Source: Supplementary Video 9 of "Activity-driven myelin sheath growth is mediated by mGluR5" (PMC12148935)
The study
The authors ask how neuronal activity affects calcium in myelin sheaths and sheath growth, and whether the glutamate receptor mGluR5 (genes grm5a and grm5b) has a part in it. They use drugs, mutants, calcium imaging and optogenetics.

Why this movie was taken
It is a check of the light-stimulation set-up in a wild-type animal; a companion movie shows a grm5a/grm5b double mutant. The larva is Tg(chx10:Gal4;UAS:ChRimsonR-tdTomato): chx10 premotor interneurons, which send long axons into the spinal cord, carry the red-light-activated channel ChRimsonR. In the methods, larvae are head-restrained in low-melting-point agarose with the tail free, and 595 nm light is delivered by an optical fibre next to the hindbrain. Single greyscale panel of the whole larva; no fluorescent signal is displayed. There is no printed clock or scale bar. A related motor assay was filmed at 100 frames per second, but the rate of this file is not stated, and many of its frames are repeats. Exact age and light-pulse times are not given for this movie.

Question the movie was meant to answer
What, if anything, does the larva's body do around light stimulation of the chx10 neurons, when, and in which part of the body?

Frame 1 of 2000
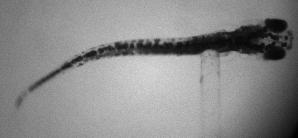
The system is the larva's descending swim circuit, read out through its tail. The chx10 (V2a) neurons are excitatory, glutamatergic premotor cells, and those in the hindbrain send long axons into the spinal cord. In other zebrafish work, they excite spinal motor circuits on their own side, while crossed inhibition silences the opposite side, so left and right axial muscles contract alternately and a bend travels tailward. Driving hindbrain V2a cells with light can start swimming (PMC10435232). Here ChRimsonR should let 595 nm light depolarise these neurons, so tail movement tests whether their spikes reach muscle. The wider study needs that control over firing to ask how active axons influence the myelin around them. The movie itself shows neither myelin nor calcium.

The head and anterior trunk lie straight, as expected with the head held in agarose, and a transparent rod, probably the optical fibre, meets the body just behind the head. It shows no glow, so the light is probably off. The caudal half nevertheless curves toward the fibre side and the fin end smears within the exposure, so the larva is probably already moving its tail without stimulation, and this frame is not a reliable resting baseline.

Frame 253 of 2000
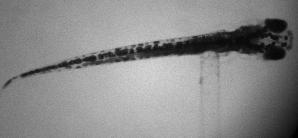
The larva is swimming when the movie opens, and its spinal motor circuit then falls silent. The trunk and caudal tail bend toward the fibre and away again in turn, often as an S with opposite bends at different body levels, which fits alternating contraction in a travelling swim wave. The caudal body swings through only about 9–13° in total, so this is gentle swimming, and the head stays held by the agarose.

The tail still moves at frame 121, is nearly straight by 129, and then holds that posture through 253, with only the fin end bent toward the fibre. Premotor drive has probably dropped, letting axial muscle relax and the elastic body straighten. The fibre shows no glow at any point, so this bout ends by itself rather than at light-off. Larval bouts are normally brief and self-ending; this one may be spontaneous or may have outlasted a pulse before the movie. The quiet posture is the better baseline.

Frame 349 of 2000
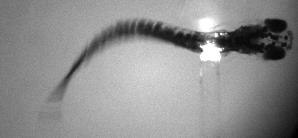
The light now comes on, and the larva swims after a short still period. The fibre tip glows against the body just behind the head from frame 337, yet trunk, tail and fin hold their quiet posture at 337, 341 and 345. By 349 the body is in a strong bend, so light precedes movement by roughly 9–15 frames. The likely chain is ChRimsonR depolarising chx10 neurons, their axons exciting spinal circuits, and motor neurons contracting axial muscle. The fibre meets the anterior trunk, so chx10 cells in the front of the spinal cord may be lit as well as those in the hindbrain. The anterior trunk bends away from the fibre while the mid-trunk and tail curve back toward it, so opposite sides seem to be active at different levels, as in a travelling wave rather than a whole-body cramp. The blurred tail is moving fast, while the head stays held.

The order rules out a bout already under way. A visual or startle response to the light could still look similar, because without the frame rate the lag cannot be put in milliseconds.

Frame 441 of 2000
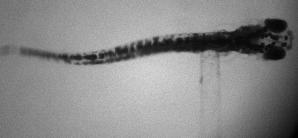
The larva keeps swimming while the light is on, and its bends alternate sides. At frame 349 the mid-body curves round toward the fibre, by 353 the whole caudal body has swept the other way, and S shapes between such strokes place opposite bends at different body levels. This strengthens the swim reading and argues against a cramp or a single startle bend. Although the fibre sits on one side, its glow also appears across the body, so chx10 neurons on both sides were probably lit; crossed inhibition would then let left and right muscle take turns. Similar postures return about every 12 frames, which is probably one beat. The head stays held.

The first strokes are by far the largest: the caudal body swings through about 37° at the start but only about 15° by 420–437, before the light goes off. The drive is therefore probably weakening, through ChRimsonR desensitisation, circuit adaptation, or the fading of an initial startle-like component. The light ends between 437 and 441. At 441 the body still holds a shallow S with a smeared tail, so swimming continues past the light.

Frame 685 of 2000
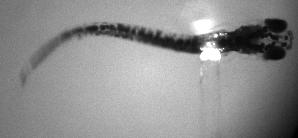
The swim circuit shuts down after the light and is then driven again by a second pulse. Left–right strokes continue in the dark to about frame 473, roughly three more beats, and by 481 the trunk is sharp and nearly straight. In other larvae a 0.1 s flash to V2a neurons can evoke swimming lasting 0.7–2 s (PMC10435232), so such carry-over is expected of the circuit. The tail then settles slightly further toward the fibre side, mostly by 521, probably as residual muscle tone fades and the body relaxes passively. It stays quiet through 653, with no spontaneous bout.

The fibre is lit by 657, but the larva is still at 661, 665 and 669. At 673 the mid-trunk shifts away from the fibre while the tail tip has hardly moved; the tail follows at 677. Movement thus lags light by about 13–19 frames and spreads from trunk to tail, as descending excitation of successive spinal segments would produce. By 685 the anterior trunk bends away from the fibre and the caudal body curves back toward it. This second light-first response after quiet makes chance overlap unlikely and shows that the circuit is excitable again. Repetition alone cannot separate direct ChRimsonR drive from a response to seeing the light; a channel-negative larva would test that.

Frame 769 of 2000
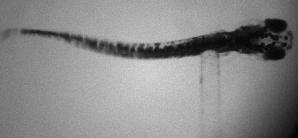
The spinal circuit sustains alternating swimming through the second pulse and is still active just after it ends. While the fibre is lit, the caudal body sweeps toward the fibre side, away from it by frame 713, then back by 727, so left and right axial muscles again take turns. The similar fibre-side bends at 727–755 need not be a held contraction: the tail is sharp at 741, as near a turning point, but smeared at 755, so similar phases were probably sampled.

Tail swing stays near 17–20° through this pulse, so the steep decline seen in the first pulse is not repeated. ChRimsonR desensitisation or circuit adaptation may already have settled to a steadier level. The light ends between 765 and 769. At 769 the caudal body is swept away from the fibre about as far as during the light, and its blur shows it is still moving. So soon after the light, this full-sized stroke was probably commanded by neurons already firing rather than being passive recoil.

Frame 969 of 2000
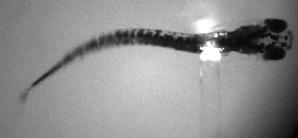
The spinal circuit winds down after the second pulse, stays silent, and then starts swimming weakly just before a third pulse strengthens it. Alternating strokes outlast the light to about frame 809, some 40 frames and three beats, getting smaller, and by 817 the trunk is nearly straight. That is too long for passive recoil alone, since a larva's body is quickly damped in water, so premotor or spinal neurons probably kept firing. The larva then holds one posture through 945.

At 949 the fibre is still dark, yet the tail lifts away from the fibre and smears: a gentle swim has begun by itself. The light comes on by 953. Bends stay shallow through 961 and become strong by 965–969, when the anterior trunk bends away from the fibre and the caudal body sweeps toward it. This bout was therefore not started by the light; the light probably boosted a spontaneous one, about 12 frames after onset, much like the lag seen before. The strong strokes, about 20° in swing, match those of the second pulse, so ChRimsonR drive has not obviously faded further. Pulse onsets are about 300–320 frames apart, so an external timer probably sets them. A visual contribution is still possible.

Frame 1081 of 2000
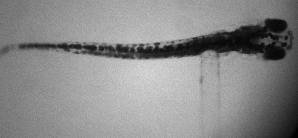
The spinal circuit keeps left and right axial muscles alternating through the third pulse. The caudal body swings away from the fibre by frame 988, back toward it by 1006, and away again by 1044. Muscle contraction is out of step along the body: at 1025 the tail tip and mid-trunk smear while a stretch between them is sharp, but at 1044 that stretch smears and the tip is sharp, near a turning point. Because the still point moves, this supports a travelling wave over a standing wobble. Postures return about every 12 frames, and on that reading the caudal body lags the trunk by about a third of a beat, so the wave runs tailward, probably through delayed recruitment of successive spinal segments.

Tail swing eases from about 20° to about 15° during the pulse, a mild loss of drive compared with the first pulse. The light ends between 1069 and 1073. At 1081 the body holds only a shallow curve with slight blur at the fin, but this is a phase of continuing strokes that still swing about 13°. The three pulses were lit for about 101–107, 109–115 and 117–123 frames, so pulse length in file frames is not constant, through either real timing or uneven frame repeats.

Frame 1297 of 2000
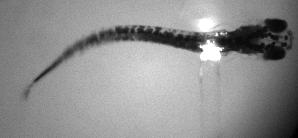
The premotor circuit is driven by a fourth pulse, and here the light clearly precedes movement. The circuit had first outlasted the third pulse: alternating strokes continue to frame 1121, about 50 frames and four beats after the light went off, and the larva is straight by 1125–1129. It then stays quiet through 1249, so the light sets bout end only loosely, with residual circuit firing probably carrying the last strokes.

The fibre is lit by 1253 while trunk, tail and fin hold their quiet posture through 1269. At 1273 the mid-trunk shifts slightly away from the fibre with little tail movement, the tail follows by 1277–1281, and strong strokes appear only from 1285–1289. The first movement thus lags the light by about 17–23 frames, starting in the trunk and spreading tailward. The weak beginning suggests that recruitment of spinal segments builds up before full swimming, unlike the abrupt first response. This rules out a spontaneous bout already under way. The lag probably includes ChRimsonR depolarisation of chx10 neurons, spinal transmission and muscle contraction, but with no known frame rate it cannot separate direct drive from a visual response. By 1297 the trunk is in a swim-like S and the caudal body smears.

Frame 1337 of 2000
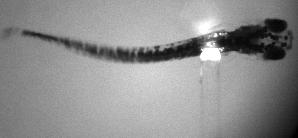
The spinal circuit now keeps a regular left-right rhythm while the light stays on. The caudal body bends toward the fibre at frame 1297, away by 1304, toward by 1310 and away by 1317, so opposite axial muscles can take over within 7 frames. Nearly the same posture returns at 1297, 1309, 1321 and 1333, and another at 1301, 1313, 1325 and 1337. A beat therefore probably lasts about 12 frames, as in the earlier pulses, though it cannot be given in hertz. The fibre is lit in every sampled frame, so the chx10 neurons probably supply sustained drive, while spinal excitation and crossed inhibition set the beat.

The bend concave away from the fibre sits in the mid-trunk at 1301 and further caudal at 1305, and the same step repeats at 1313–1317 and 1325–1329. At this beat length the bend is travelling tailward, the direction that would push a free larva forward. Tail swing holds at about 16–18° with no clear decline, and the head stays held.

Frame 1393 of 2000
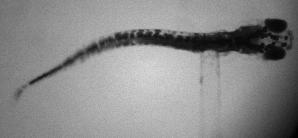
The spinal circuit keeps alternating to the end of the fourth pulse and is still moving the tail just after it. The caudal body bends toward the fibre at 1346 and 1356, away from it at 1365, and is in another S by 1374, so left and right axial muscles are still taking turns. The 1373 posture returns at 1385, again about 12 frames later, so the beat has not obviously changed. The light ends between 1385 and 1389, yet the bend at 1393 is about as deep as at 1356 and the caudal body still smears. This stroke was probably commanded by premotor and spinal neurons already firing, since less than 10 frames had passed.

This pulse was lit for about 133–139 frames, longer than the others in file frames, through either a longer pulse or uneven frame repeats. Tail swing dips to about 9–12° near 1345–1365, then recovers to about 15° before the light ends. ChRimsonR drive is therefore not simply running down; fluctuation in the circuit's own rhythm is a likelier explanation for the dip.

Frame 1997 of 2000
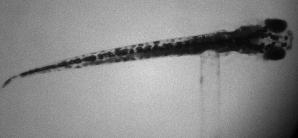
The spinal circuit finishes its fourth bout, answers a fifth light pulse, swims once more by itself in the dark, and ends silent. After the fourth pulse, shrinking strokes continue to about frame 1437, some 50 frames past the light, and the larva is nearly straight by 1449.

The fibre is lit again from 1565 to 1681. The body is still through 1577, begins to move at 1581, about 13–19 frames after light onset, and alternates strongly by 1593. Tail swing eases from about 18° to about 13°, with postures still returning about every 12 frames. This time swimming stops almost with the light: one full bend at 1685, a last shallow one at 1689, and a nearly straight body at 1693. Circuit activity therefore need not outlast the light for several beats; the state of the rhythm when drive ends may decide.

With the fibre dark, a brief bout of alternating bends runs from 1821 to about 1853, swinging at most 13°. It is probably spontaneous, because it begins more than 130 frames after the last pulse. The larva then returns to its quiet posture and keeps it at 1896 and 1997, so there is no lasting cramp or paralysis.

Overall, all five pulses came with alternating swimming, but one of those bouts had begun before the light. This fits chx10 neurons driving spinal circuits, but without a channel-negative larva a visual response remains possible.

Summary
Chx10 premotor neurons excite spinal circuits, in which crossed inhibition is known from other work to make left and right axial muscles alternate. In this head-held larva, the free trunk and tail report that output. The larva opens in a gentle swim with the fibre dark, then lies quiet from about frame 129 to 345. The light is seen on at 337–437, 657–765, 953–1069, 1253–1385 and 1565–1681. Each pulse brings S-shaped, alternating bends that recur about every 12 frames and travel tailward. In pulses one, two, four and five the larva is lit but still at first, and movement follows light onset by about 9–23 frames. In pulse three weak swimming has already begun at 949, before the light, and then strengthens. Strokes continue about 35–50 frames after the first four pulses, but under 10 after the fifth. A further dark bout runs from 1821 to about 1853, and the larva ends quiet. Strokes are largest at the start of the first pulse, about 37° of tail swing, and about 18–21° at best in later pulses, so the response weakens after its first strokes and then holds fairly steady.

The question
The trunk and tail swim during all five pulses, while the head stays restrained. The swimming is alternating bending rather than one twitch or a held cramp. Frames 349, 685, 1297 and 1593 show the responses, and 1297–1337 the alternation. Frames 345, 669, 1269 and 1577 show the larva lit but still; 673 and 1273 show the trunk moving before the tail. Frames 473, 809, 1121 and 1437 show movement outlasting light, and 1693 a prompt stop.

The movie answers what, when and where clearly, but the cause only partly. Swimming also occurs in the dark, at the opening, at 949 and at 1821–1853, so one response to light is not proof by itself; four light-first responses in five pulses are stronger evidence. In another study, siblings without the channel moved after only about 6% of brief flashes in the ChrimsonR test, though at a different wavelength and duration (PMC10435232). Without such a control here, visual or heat responses remain possible, and whether hindbrain or anterior spinal chx10 cells were lit is open. In the companion movie, one grm5a/grm5b mutant also swims during each pulse. This movie shows nothing about mGluR5, calcium or myelin, and latency or beat rate in seconds is unavailable.

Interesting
1. Swimming outlasts the light by three to four beats after four pulses, but stops within about one beat after the fifth. Spinal or premotor firing probably persists, since passive recoil seems too brief, and the rhythm's state at light-off may decide for how long. Confidence is moderate. Motor-nerve recording in a paralysed larva, with varied pulse lengths, would test it.

2. The first pulse evokes much larger strokes than any later one. Incomplete recovery of ChRimsonR, circuit adaptation, or a startle to the first light could each explain this. Confidence is low, from one larva. Longer gaps between pulses, and a channel-negative sibling, would separate them.

3. Dark bouts swing at most about 13°, and the weak bout at 949 grew to about 20° once the light came on. Light may add drive to a rhythm the spinal cord already produces, rather than impose its own. Confidence is low. Timing pulses to fall before, during and after spontaneous bouts would test it.

